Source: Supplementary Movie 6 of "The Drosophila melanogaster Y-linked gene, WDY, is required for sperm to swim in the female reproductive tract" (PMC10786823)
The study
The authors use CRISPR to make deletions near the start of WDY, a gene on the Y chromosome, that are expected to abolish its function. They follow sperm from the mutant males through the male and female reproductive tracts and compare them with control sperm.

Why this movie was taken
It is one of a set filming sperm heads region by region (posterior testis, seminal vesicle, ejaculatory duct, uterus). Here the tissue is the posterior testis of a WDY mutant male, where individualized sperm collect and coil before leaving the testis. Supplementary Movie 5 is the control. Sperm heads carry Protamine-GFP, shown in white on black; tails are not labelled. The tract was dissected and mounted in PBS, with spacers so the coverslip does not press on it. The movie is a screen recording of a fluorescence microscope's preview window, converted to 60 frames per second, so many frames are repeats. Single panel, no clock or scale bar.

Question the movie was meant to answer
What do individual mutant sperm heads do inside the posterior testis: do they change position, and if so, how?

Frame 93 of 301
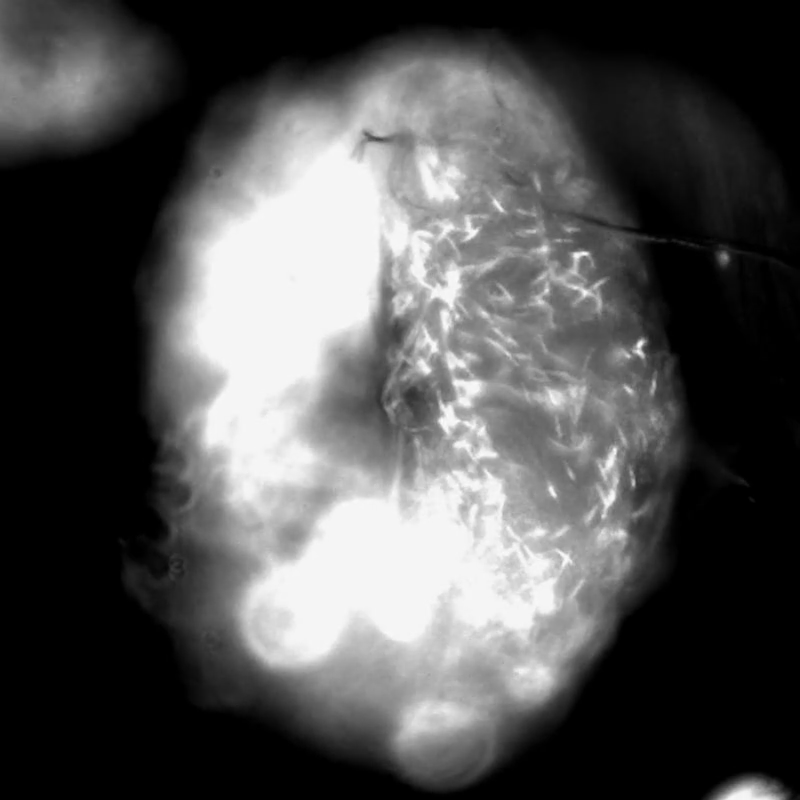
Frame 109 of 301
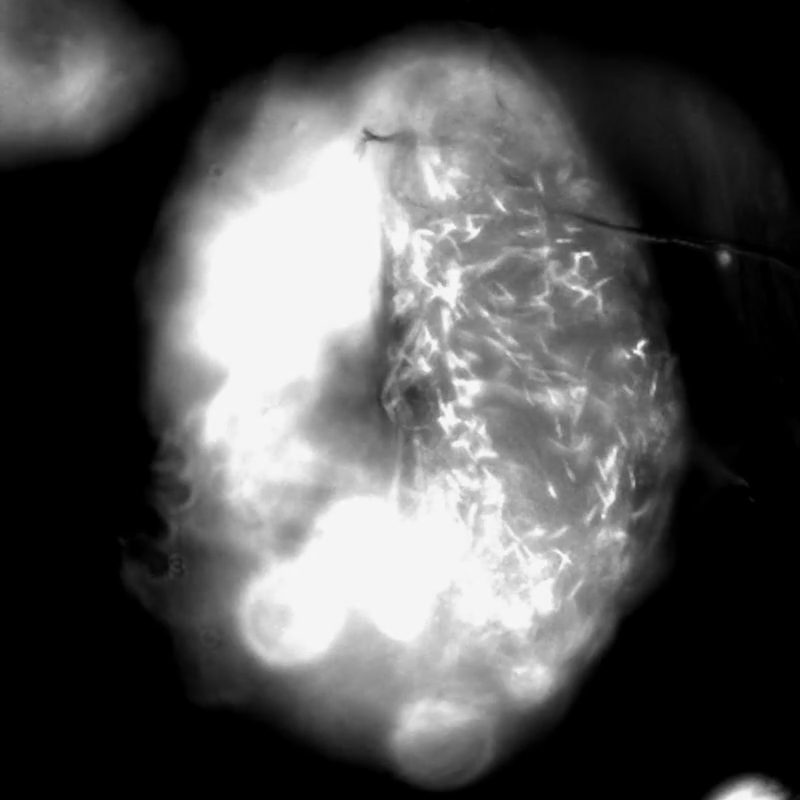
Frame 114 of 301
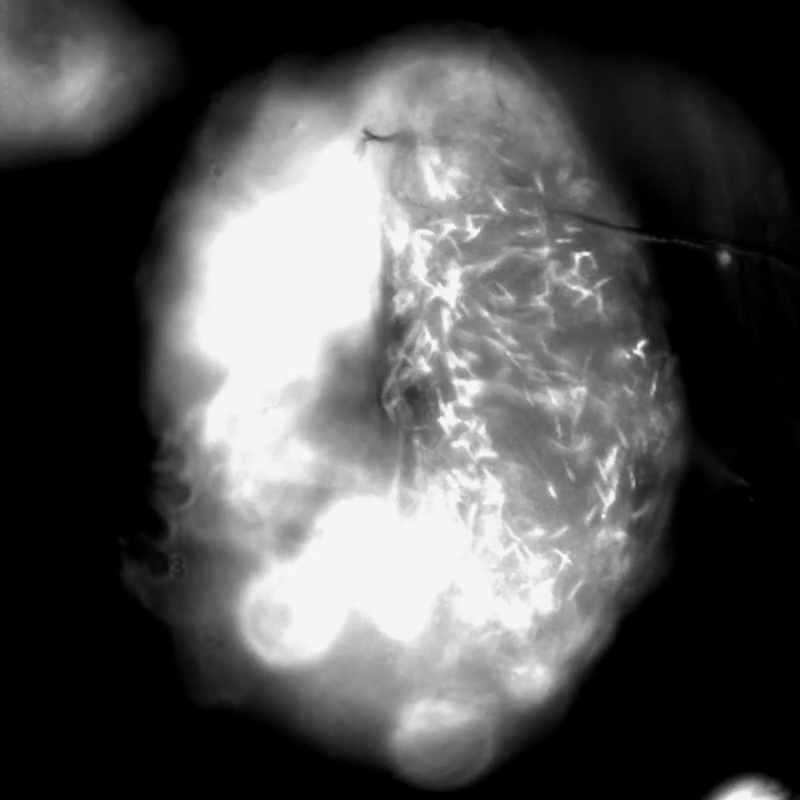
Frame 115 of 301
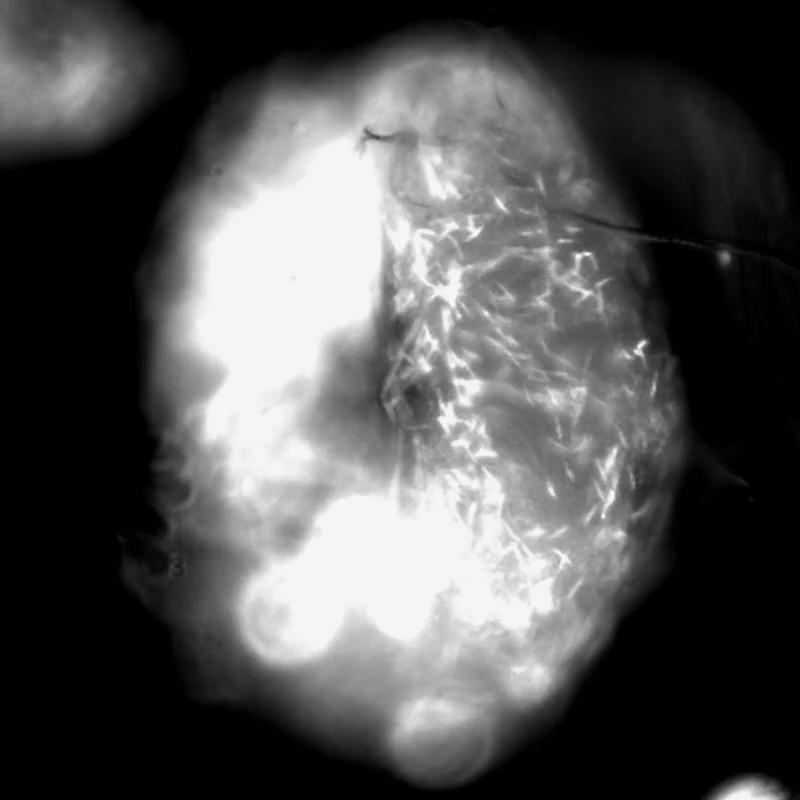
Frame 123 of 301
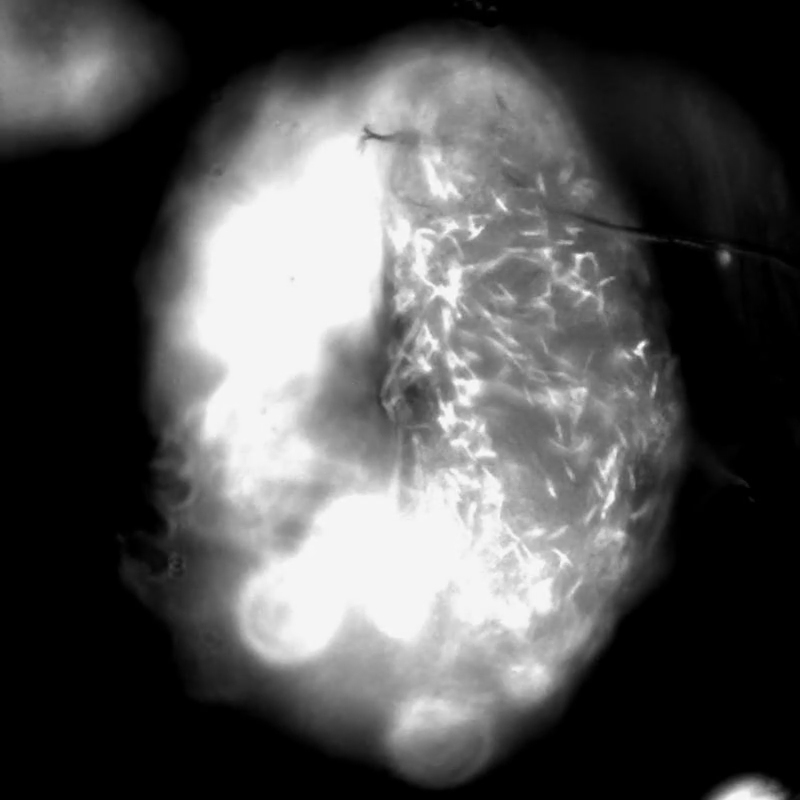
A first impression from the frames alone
Single mutant heads glide one way along curved paths, with no visible reversal. Seen: one needle leaves the star-shaped cluster and moves away. Later, a thin head slides out of the edge group and leaves its neighbour behind. Neighbours stay put and tissue sway is much smaller. Neither head visibly backs up. Established: flagellar bending is driven by axonemal dynein, and the unlabelled tail is far longer than the head. Inference: some WDY-mutant tails probably still generate force here. The steadiness looks more like being threaded along a track than like local rocking. Dragging by active neighbours remains possible.

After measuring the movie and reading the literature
A few mutant fly sperm glide within testis
In one WDY-mutant fly testis, a few sperm heads slide one way for a few seconds past nearly still neighbours while most heads stay put, so some mutant sperm are probably motile there, as the authors already reported.

The decisive test, seeing the tails or blocking ATP or dynein, cannot be run on this movie, so what drives the heads is untested. What can be checked is whether heads move, and they do. After removing repeated frames and two brightness glitches, both heads named by the reader glide. The first pokes out of the star-shaped group by about frame 43, earlier than stated, and its leading edge advances 35 px without a resolvable backward step. The second emerges around frame 205, bends upward and separates from its bright neighbour, gaining 28 px, while that neighbour moves at most 2.2 px and the thread 2.9 px.

Other heads move too. One waits about 2.5 s, then travels up 33-35 px by three methods. Nearby, one head moves down 9-13 px and another up-left 14 px. Opposing motion among nearly still sperm argues against bulk flow or contraction.

Several measurements limit this. An automatic count finds only 2 of 58 features moving at least 10 px, so gliders are a minority, although the method misses late or stretching heads. Template tracking gives shorter distances than the leading edge for the star and edge heads, and the star head tilts into a dot. The group the star head left shifts 7 px, and a rod-shaped signal shifts and partly returns. 'No reversal' holds for 4 of 4 clean edge tracks over at most five seconds, not for the testis as a whole; 'steady' ignores clear pauses.

The control testis shows gliding by eye, but automatic tracks there backtrack in 17 of 18 movers, so one-way motion was not confirmed. In the mutant seminal vesicle 0 of 64 features move that far.

The best reading is that a few mutant sperm have working but weak tails. Being pulled by an active neighbour remains possible, and 'threaded along a track' is only suggested by curved paths.

The authors already say that WDY heads in the posterior testis often moved around and that some mutant sperm develop motility; they plot short tracks and score 23 organs. Their static Figure 1 shows the backed-up testis, and the supplementary figures do not address testis motion. What remains unreported in the passages I read is small: direction kept for seconds, pauses, and opposing passage, in one testis. Directed single-sperm motion is known from the female tract. The finding is real, largely the paper's own, and of low novelty.

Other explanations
1. Dragged by motile neighbours or entangled tails, about 20%. For: long packed tails; remaining star group shifts 7.2 px; tails unlabelled. Against: the edge head's bright neighbour moves at most 2.2 px. Some other mutant sperm would still have to be active.
2. Focus or tilt change mimicking movement, about 6% for the whole effect, higher for the star head. For: it shrinks to a dot; template distances are smaller than front distances for three heads; the rod's brightness shifts back. Against: the (551,490) head moves 33-35 px by three methods; the edge head visibly separates.
3. Tissue contraction, drift or bulk flow, about 3%. For: a common shift of 1-2 px around frames 109-120. Against: too small, and opposing directions coexist.
4. Repeated or spliced frames, below 1%: movement builds up over about 59 distinct frames with the glitch frames removed.

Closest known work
Nearest: PMC10786823 (source, opened): same movie, same conclusion that some mutant sperm are motile in the testis. Left as new: only descriptive detail (one-way for seconds, pauses, opposing directions) in one testis.
PMC9915733 (preprint of the same study, opened): same statements.
PMC3098850 (opened): two-colour sperm in the female tract move tail-first (220 of 222 wild type; 134 of 143 amo mutant). Same: persistent directed motion of single fly sperm. Differs: female tract, not testis or WDY; tail direction seen.
PMC12059139 (opened): dTSSK2 mutants have less motile sperm that accumulate in the testis; no in-testis head tracking in the passages read.
PMC8689351 (opened): live imaging of coiling and release at the testis base in PBS; no single-head gliding in the passages read.
PMC2683793 (search result only): head cyst cell holding spermatid bundles.

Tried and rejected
A claim that many mutant heads glide: rejected, 2 of 58. A claim that mutant gliding is slower than control: dropped; hand-picked paths, one movie each, and control tracks contaminated by sway or slips. A claim that one-way motion also holds in the control: not confirmed, 17 of 18 movers backtracked. Automatic counts for the two ducts: discarded. Template tracking underestimates heads that stretch or slide along their own axis (star 16.5 vs 35 px; edge 5 vs 28; (592,413) 3.6 vs 27), so both are given. Leading-edge fits for (557,417) and (603,495) were threshold-sensitive and not used. First neighbour script failed and was redone. Looked for reversal: only the ambiguous rod near (655,385). No micrometre conversion: figure match by eye only.

